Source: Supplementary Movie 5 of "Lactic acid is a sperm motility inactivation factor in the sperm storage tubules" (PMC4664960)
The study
The authors work on Japanese quail, whose females keep sperm in small tubules of the oviduct. They ask what controls sperm motility there, and test how lactic acid and pH act on the sperm and their flagella.

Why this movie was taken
It is one of a pair of axoneme sliding assays, at pH 7.4 (Movie 4) and pH 5.4 (Movie 5). File order and label make this the pH 5.4 one; nothing printed in the frames confirms the pH. Ejaculated sperm were stripped of their plasma membrane with Triton X-100, placed in a chamber slide, treated with trypsin for 2 min, washed with assay buffer whose pH was set with L-lactic acid, then perfused with 1 mM ATP. Single panel, dark-field microscopy, no fluorescent marker: brightness is scattered light. The printed clock runs from 7.82 s to about 29.9 s; when ATP arrives on this clock is not stated. No scale bar.

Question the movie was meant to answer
Do the demembraned, trypsin-treated axonemes slide apart after ATP is perfused in this buffer, and to what extent?

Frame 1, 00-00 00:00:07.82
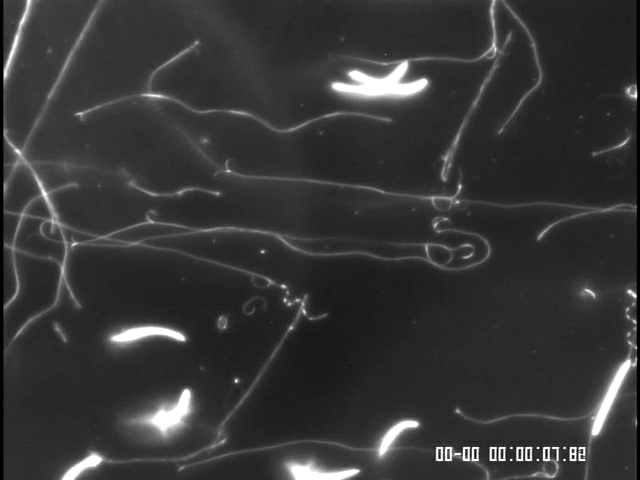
These are quail sperm reduced to their motor machinery. The thick, curved rods that scatter most light are heads packed with condensed chromatin, and the long threads are flagella, whose core is the axoneme: nine doublet microtubules around a central pair. Dynein arms on each doublet use ATP to walk along its neighbour. In an intact flagellum, nexin links and other constraints, with radial spokes helping to coordinate dynein, turn this sliding into bending. Triton has removed the membrane, so ATP and protons reach dynein directly, and trypsin should have cut the links, so active dynein could make doublets telescope out of the bundle. The assay asks whether dynein can still do that in lactic acid buffer, presumably pH 5.4, separating motor force from membrane, metabolism and beat control.

At this moment most axonemes lie as long, continuous threads, one still joined to its head. Some are already disrupted: fine strands fork away and ends curl into hooks and loops, suggesting digestion or handling has loosened doublets or accessory fibres. The beaded, coiled strand beside one head is probably unravelled mitochondrial sheath from the midpiece. Because ATP's arrival is not marked, these splayed ends cannot yet be credited to dynein; a single frame shows no sliding, only the starting arrangement.

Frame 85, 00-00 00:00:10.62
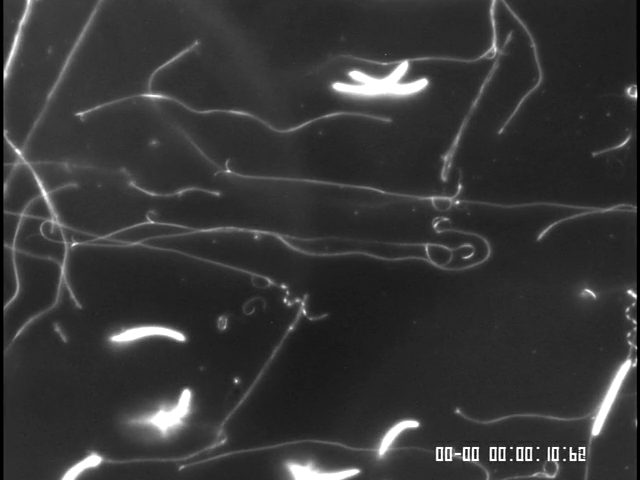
The axonemes do no detectable sliding over these 2.8 s. Each thread keeps its length, overlaps and forks, no doublets telescope from the bundles, and the hooked and looped ends hold their curvature. This supports reading those splayed ends as damage already present when the clip begins, though earlier sliding remains possible. Loose particles drift, and a poorly focused free strand beside the clustered heads shifts slightly, which fits thermal motion rather than dynein force.

The likeliest reason is that ATP has not yet arrived, because the matched pH 7.4 axonemes are just as still for about 7 s before their own perfusion. In other sperm stripped and protease-treated this way, doublets slide at roughly 25 to 30 µm/s in sea urchin (PMC4749303), so active sliding at anything near that rate should be obvious here. This stretch is therefore best taken as a baseline and says nothing yet about acid acting on dynein.

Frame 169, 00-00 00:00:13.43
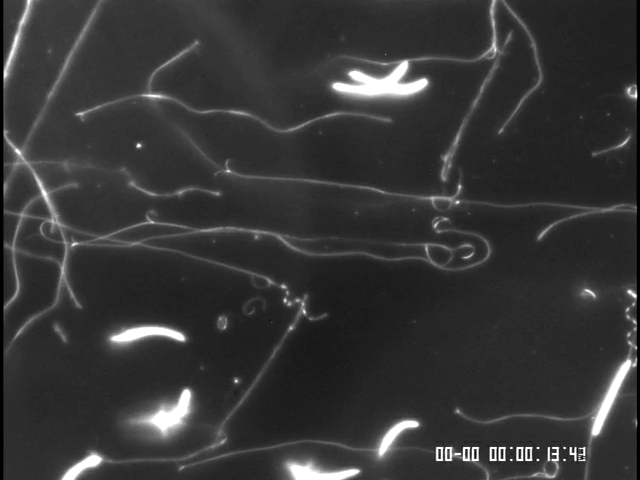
The axonemes still do not slide: over another 2.8 s, no doublets emerge from any bundle, and the forks, hooks and overlaps keep their lengths and positions. With nearly 6 s now seen, even sliding several times slower than in sea urchin axonemes should have shown, so dynein is doing no visible work on the bundles.

A loose particle near the hooked thread wanders back and forth and settles into focus without steady travel, which points to Brownian motion with little flow. Perfusion is therefore probably not under way. The faint, out-of-focus strand beside the clustered heads shifts again, so at least that one is not fully stuck to the glass, yet it neither beats nor telescopes. Absent ATP is the simplest explanation, since axonemes at pH 7.4 are equally quiet before their perfusion; acid-suppressed dynein cannot be judged from this stretch.

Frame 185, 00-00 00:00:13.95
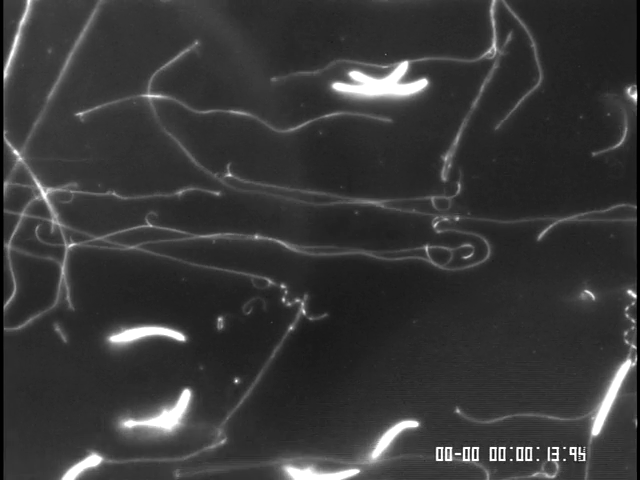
Perfusion probably reaches the axonemes here, so flow rather than dynein is moving them. They lie still until about 13.82 s; then, within roughly 0.13 s, loosely held parts across the field shift together. The lower flagellum and long central thread bow the same way, free ends swing, a head shifts slightly, and the wandering particle disappears, presumably swept off. Attached heads and the main crossings mostly hold, as expected if fluid drags only the unstuck lengths.

The strand beside the clustered heads, the left-hand strand and the raised head tip seem to extend, but their ends have probably been pushed into the focal plane. No bundle shows a doublet telescoping out of it.

The matched pH 7.4 movie begins with the same kind of abrupt, field-wide jolt after a still period, which supports reading this as the ATP perfusion. The earlier stillness would then be a pre-ATP baseline, and the informative test begins now, although ATP needs time to mix and reach the dynein arms.

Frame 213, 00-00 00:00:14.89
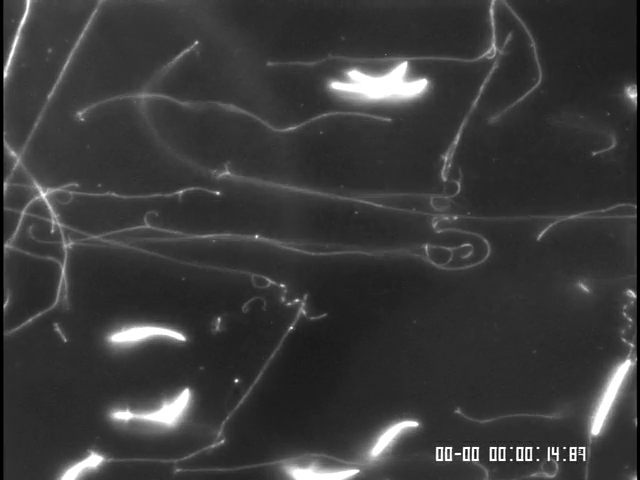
Fluid drag, rather than dynein, still seems to be moving the axonemes, and it strengthens abruptly at the end of this interval. For about 0.8 s they shift in smaller jolts: the long central thread and the strand by the clustered heads settle into new courses, and the short bright end near the right-hand upright head swings round by about 14.3 s. Then, between roughly 14.75 and 14.89 s, loose lengths respond across the field. The strand beside the clustered heads pulls almost straight, a curved strand near the right-hand side swings from an arc to a slant, and a looser curved strand blurs as it swings or lifts out of focus. Attached heads and main crossings largely hold, as expected when flow tensions threads fixed at a few points.

The strand by the heads straightens by losing its waviness, with little gain in reach, so slack is being taken up. Straightening involves no doublet sliding, and no thinner strand visibly telescopes from a bundle. If this is the ATP perfusion, the nucleotide may only now be arriving, too early to say that acid has blocked dynein.

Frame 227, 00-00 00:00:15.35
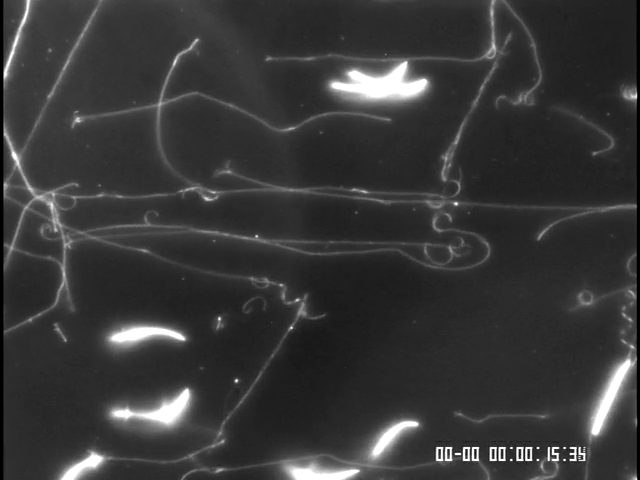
Several axonemes now curl or fray at their free ends within about half a second, the first changes likely to be dynein-driven. To the right of the clustered heads, a flagellum winds its gently bent free end into tight coils between about 15.02 and 15.14 s. Inside the looped end, a single curved tip splays into several finer filaments by about 15.3 s, and the hook at the left-hand crossings splits into two fine hooks. On the strand near the right-hand upright head, the bright tip now appears as a small ring, partly because it turns into view.

In ATP, loosened doublets can curl when dynein acts on strands still joined along part of their length, and splitting one tip into several is what sliding apart should give. The coiling flagellum had already been swinging freely in the flow, so recoil on breaking free of the glass explains it less well, though drag may still have released stored tension.

The blurred curved strand settles into focus, bringing its frayed lower end onto the left-hand strand. That strand now seems to run on across the field, but the long central thread has moved into line with it, so overlap probably explains the apparent extension. The long bundles themselves stay whole.

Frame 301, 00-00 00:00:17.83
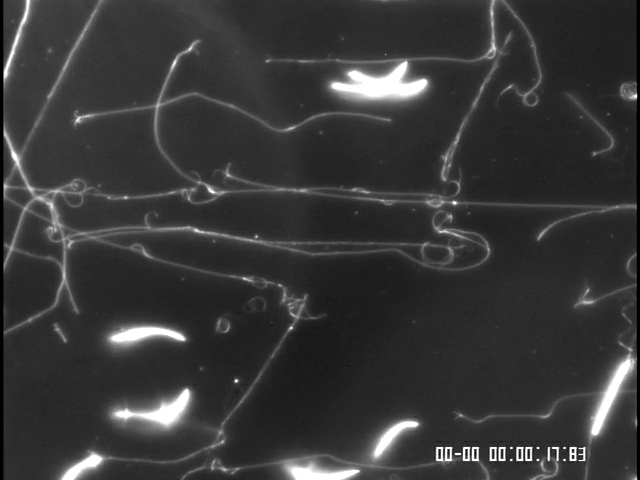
Axonemes now come apart locally, with the clearest sliding of the clip. On the long straight thread a short bright segment, about a fifth of a head long, appears at about 15.62 s and travels toward the hooked strand. It slows, pauses from about 16.15 to 16.35 s, moves on, passes the bright speck and reaches the ring at the hook by about 17.4 s, having covered some three quarters of a head's length. It still moves after nearby specks have gone still, so drift in flow explains it poorly; dynein carrying a doublet fragment or a slack fold along the bundle fits better.

On the thread below the paired bundles, a strand peels away as a front that covers about a head's length in 0.2 s, leaving a side loop by about 15.9 s. That is probably too fast for dynein stepping, so strained doublets may be zipping off once loosened. At the nearby looped end, a fine strand separates from the outer arc from about 15.5 s and pulls across as a chord by 16.2 s, then holds. A free end at the left-hand crossings curls into a ring near 15.45 s, and the ring near the right-hand head opens into a fork.

Most long bundles stay intact, so sliding is limited, not wholesale. The lower right strand lengthens mainly by coming into focus.

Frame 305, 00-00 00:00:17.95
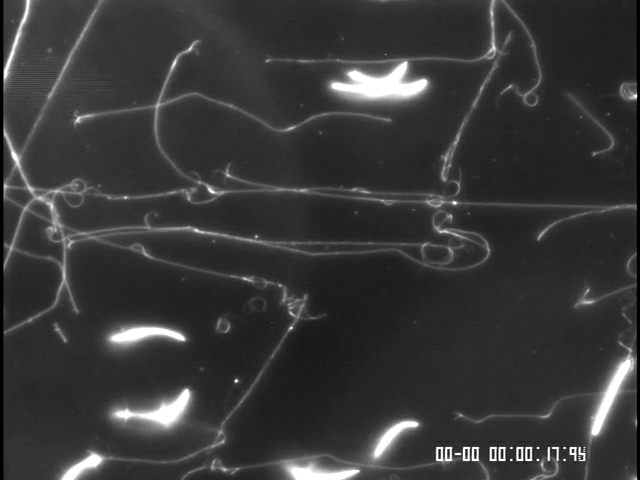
The axonemes do not visibly slide or unravel further over this 0.12 s. The fine strand pulled across the loop, the small hooks and the frayed ends keep their shapes, and the long bundles keep their length and overlaps. The loose specks beside them also stay put, so little fluid is moving past. The curled strands are therefore not being held in place by drag; bending elasticity, adhesion to the glass or remaining links probably hold them.

This stillness weighs little against dynein activity. Even at several micrometres per second, the rate known from sea urchin axonemes, a doublet would move only around a micrometre or less in this time, which could be hard to see. It does show that the local fraying of the past few seconds is not running on as fast, continuous disintegration. A brief brightening across the upper field is gone by the end and moves no axoneme, so it probably reflects illumination or recording rather than arriving ATP.

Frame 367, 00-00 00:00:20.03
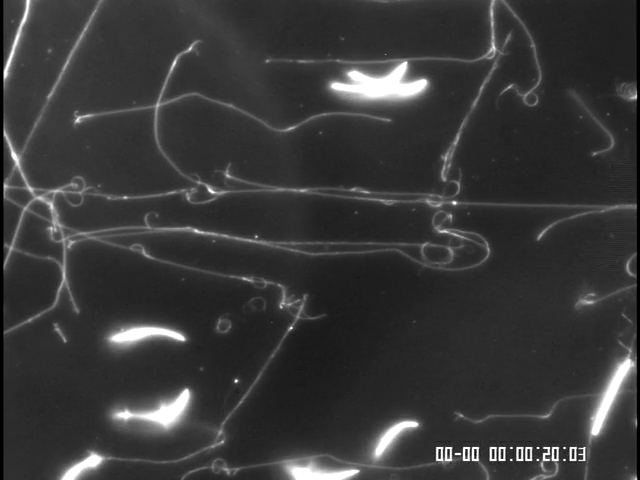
The long axonemes remain intact, with no doublet sliding over these 2.1 s: bundles keep their length and overlaps, the chord across the loop holds, and the lower right strand's forked tip stays where it was. Only short, already frayed ends change. On the strand nearest the right-hand upright head, a finger-like filament loses its upright shape by about 18.4 s, then stays low and curled in a hazy tuft. The tangle at the bend of the lower long strand also rearranges, without lengthening.

Both changes go one way and then hold, so thermal bending alone does not explain them; relaxation of freed strands or weak dynein activity within them could. If the flow near 14 s brought ATP, the bundles have now had about six seconds in it with only local fraying, and shape change across the field has fallen almost to its level before the flow. In the matched pH 7.4 movie, at the same delay, bundles are still coming apart several times faster than here. That strengthens the case for weak or blocked sliding at low pH, although adhesion or digestion could differ between the two preparations.

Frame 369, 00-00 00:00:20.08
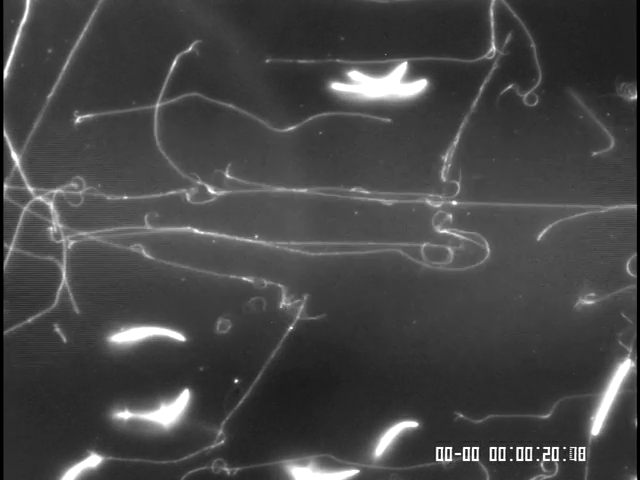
The axonemes do not visibly slide, bend or fray further in this 0.05 s. The long bundles keep their ends and overlaps, the ring and chord at the looped end hold their shape, and the splayed tip of the strand descending toward them stays as it was. Nearby specks keep their places too, so no burst of flow is pulling on the loose strands.

The interval is too short to test dynein: even at several micrometres per second, a doublet would advance only a few tenths of a micrometre. The haze that brightens the middle of the field moves no filament and comes with fine line noise, so, like the brightening near 17.9 s, it is probably an illumination or recording fluctuation rather than ATP arriving or material released from axonemes. The case for weak or blocked sliding is therefore unchanged.

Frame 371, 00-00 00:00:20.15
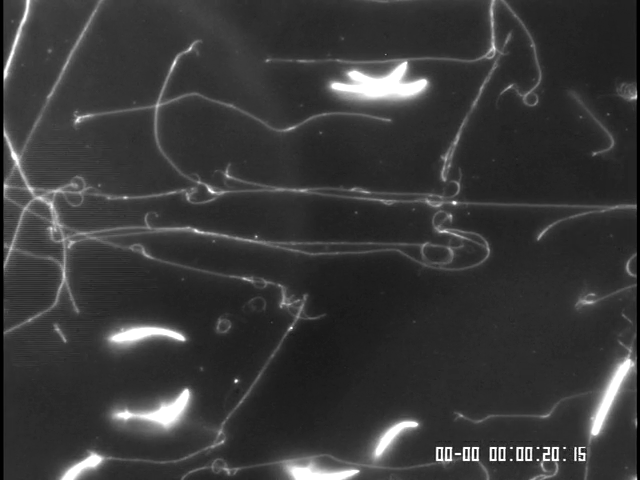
The axonemes show no sliding or fraying over this 0.07 s. The paired long bundles keep their ends and overlaps, the ring and chord at the looped end hold their curvature, and the frayed lower tip of the strand descending toward them has the same splay. One small motion begins: the stretch of the lower right strand nearest the upright head starts to slant, while the rest of that strand and its forked tip stay put. A local release or slackening would do this; the shift is too small to assign to dynein.

The haze over the middle of the field has faded while nearly every filament and speck stayed in place. Material released from axonemes would be unlikely to clear so fast without flow, which supports the earlier reading of an illumination or recording fluctuation. The case for weak or blocked sliding, and the uncertainty over whether acid is the cause, stay as they were.

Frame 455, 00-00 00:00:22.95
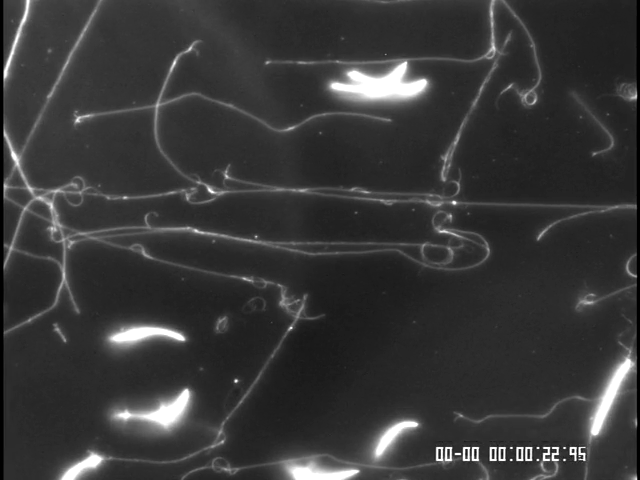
One axoneme shifts abruptly at the start of this interval, then the field stays settled, with no doublet sliding over these 2.8 s. Between about 20.15 and 20.22 s the lower right strand bows into an arc beside the right-hand upright head and keeps that shape, while its straight outer length and forked tip do not move. A single step confined to one stretch, with no flow on neighbouring specks, fits a strand slipping from an attachment near the head and slackening; a brief push of doublets from behind the head is possible but cannot be seen.

The long bundles keep their ends and overlaps, and the small hook, side loop and fork near the left-hand crossings hold their shape. This interval is long enough to be a fair test: at sea urchin rates a doublet would have moved tens of micrometres. A small detached coil beside the curved head also goes from an open ring to a narrower, tilted outline without travelling, probably turning by thermal motion.

If the flow near 14 s delivered ATP, about nine seconds have now produced mostly local fraying. Dynein sliding is therefore weak or blocked in most bundles, though acid, incomplete digestion and adhesion to glass remain unseparated here.

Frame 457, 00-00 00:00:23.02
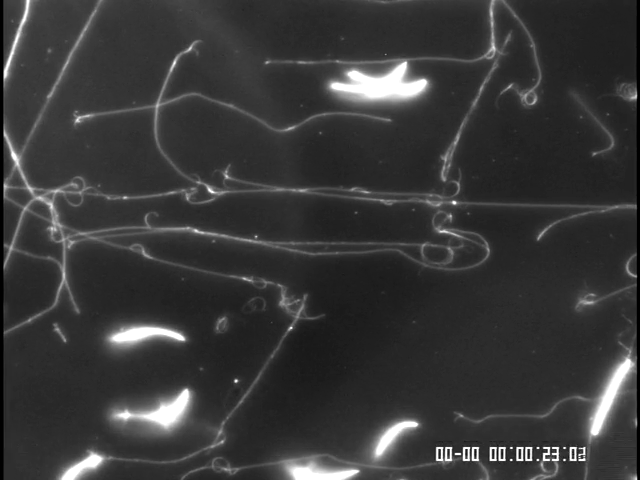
The axonemes show no sliding, bending or further fraying over this 0.07 s. The frayed tuft where the strand below the paired bundles meets the straight oblique thread keeps its arrangement of fine filaments. The paired bundles keep their fork and overlap, and the detached coil near the curved head holds its narrow, tilted outline. Specks beside the threads also stay in place, so no flow is pulling on the loose ends.

Even at sea urchin rates, a doublet would advance only a few tenths of a micrometre in this time, so the interval does not test dynein. The case for weak or blocked sliding still rests on the longer still periods, with acid, incomplete digestion and adhesion to the glass unseparated.

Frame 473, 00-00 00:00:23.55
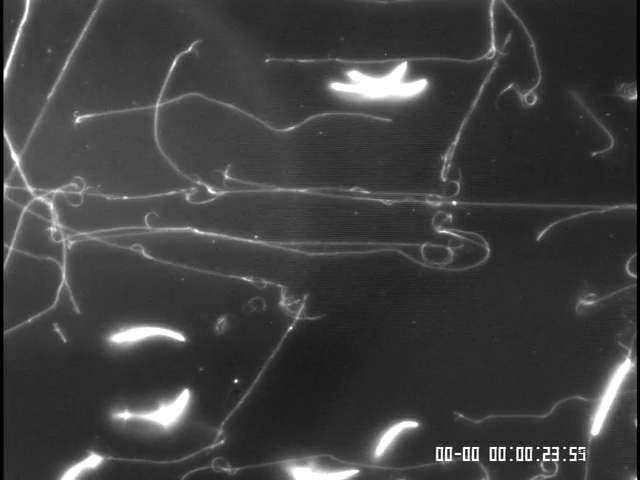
The axonemes again show no sliding, bending or further fraying, this time over 0.53 s. The forked strand left of the curved head keeps the length of both arms, and the small hook on the paired bundles and the side loop on the thread below them hold their curvature. At sea urchin rates, a doublet would have advanced a couple of micrometres or more, around a tenth of a head's length, so fast sliding should just have been visible. This is a modest test, but it agrees with the longer still periods.

The short detached rod near the fork keeps its angle, and the small coil beside the curved head its outline, so no flow is tugging on them; adhesion to the glass may also be holding them. Background haze comes and goes twice without moving any filament, which fits fluctuating illumination or recording, not fresh ATP. Acid, incomplete digestion and adhesion remain unseparated as reasons for the weak or blocked sliding.

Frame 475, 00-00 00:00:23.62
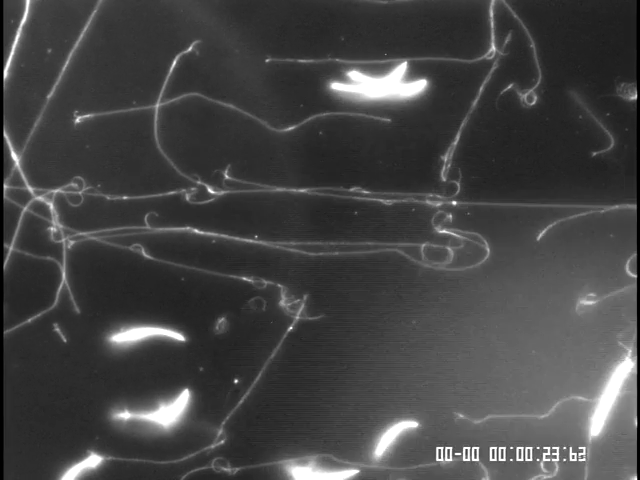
The axonemes do not visibly slide, bend or fray further over this 0.07 s. The ring and fork at the looped end of the paired bundles hold their curvature, the lower right strand keeps its kinks and splayed tip, and the hazy tuft near the right-hand upright head keeps its curled outline. Even at sea urchin rates a doublet would advance only a few tenths of a micrometre, so dynein is not tested here.

The background brightens around these strands, but nothing in the brighter area is pulled or displaced, even the fine, loosely held tips that swung in the flow near 14 s. As with the earlier hazes, it is therefore probably an illumination or recording fluctuation, not fresh ATP solution or protein released from axonemes. The case for weak or blocked sliding, and the uncertainty over its cause, are unchanged.

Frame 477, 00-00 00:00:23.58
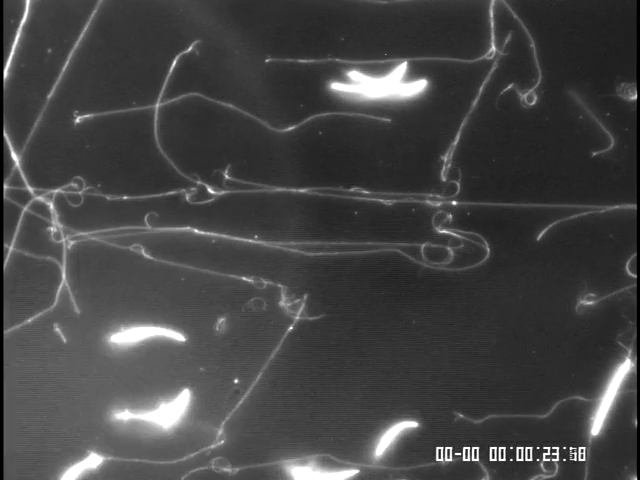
The axonemes show no sliding, bending or further fraying in this step. It is probably about 0.06 s long, because the blurred clock digit reads better as 23.68 than 23.58. The ring and chord at the looped end keep their curvature, the lower right strand keeps its kinks and splayed tip, and the flagellum joined to its head at the lower edge keeps its course.

Fine filaments near the tip of the right-hand upright head, and a wisp above the nearby tuft, stand out more now, but only because the background there has darkened. They should not be counted as doublets newly extruded by dynein. The haze has gone from this region and strengthened around the lower left heads without displacing a strand, which again fits fluctuating illumination or recording better than fluid exchange. A doublet at sea urchin rates would move only a few tenths of a micrometre, so dynein is not tested and the case for weak or blocked sliding is unchanged.

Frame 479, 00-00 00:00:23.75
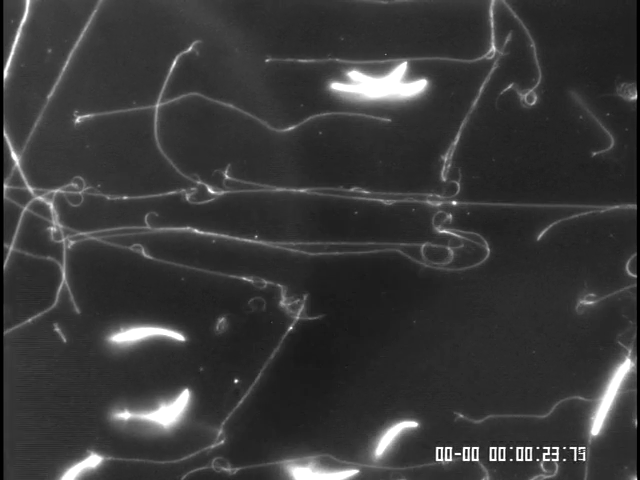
The axonemes show no sliding, bending or further fraying in this step, which is about 0.07 s if the previous frame's blurred clock reads 23.68. The forked strand near the two lower left heads keeps both arms, the small hook and side loop above them hold their curvature, and the short detached rod and coil keep their angles. These loose pieces would be among the first to turn in a current, so either the fluid is nearly still or they are stuck to the glass.

The haze around these heads has cleared without carrying anything away. A faint wisp between the lower, angular head and the foot of the oblique thread stands out better on the darker background, but it was already there and is not a newly extruded doublet. Even at sea urchin rates, dynein would move a doublet only a few tenths of a micrometre, so the case for weak or blocked sliding, and its unresolved cause, are unchanged.

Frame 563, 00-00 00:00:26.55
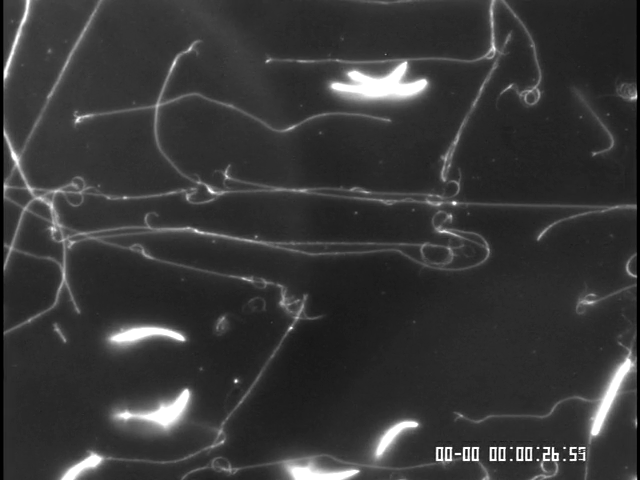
The axonemes still do not slide over these 2.8 s, long enough to be a fair test because fast dynein would have moved doublets by 10 µm or more. The paired bundles keep their ends and overlap, the forked strand left of the curved head keeps both arms, and the small hook and side loop hold their curvature. The detached rod and coil barely turn, so fluid flow is negligible or these pieces have stuck to the glass.

The fine curls and frayed tips elsewhere keep their arrangement. A very faint wisp becomes discernible beside the bright speck near the oblique thread, but it joins no bundle traceably and is probably loose debris coming into focus.

If flow near 14 s brought ATP, the bundles have now had over 12 s with only early, local fraying. In the matched pH 7.4 movie, many axonemes are by this delay splayed into clusters of fine curls that are still changing. That contrast favours low pH as the cause of the weak sliding, although one movie per pH cannot exclude a difference in digestion or adhesion.

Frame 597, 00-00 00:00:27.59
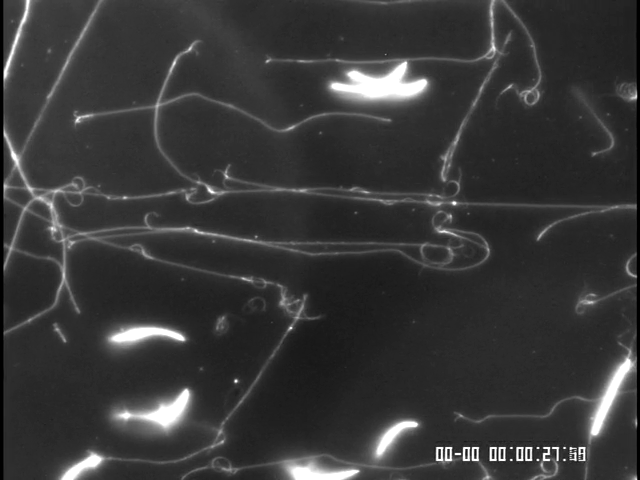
The long axonemes still show no doublet sliding over this interval, about 1.1 s. At sea urchin rates a doublet would have moved about a head's length or more, yet the paired bundles, the long straight thread and the frayed strand descending toward them all keep their ends and overlaps. The bright speck on the straight thread, a convenient fixed mark, does not travel either.

Even the finest freed fibres are nearly at rest. Inside the looped end, the very fine hooked strand beside the ring and a faint small curl next to it are both present at the start and at the end, varying only slightly in clarity while the ring, chord and outer arc hold still. Freed doublets or accessory fibres flexing a little through the focal plane would do this, and nothing lengthens. Sliding therefore still looks weak or blocked in the bundles, with acid, incomplete digestion and adhesion to the glass unseparated.

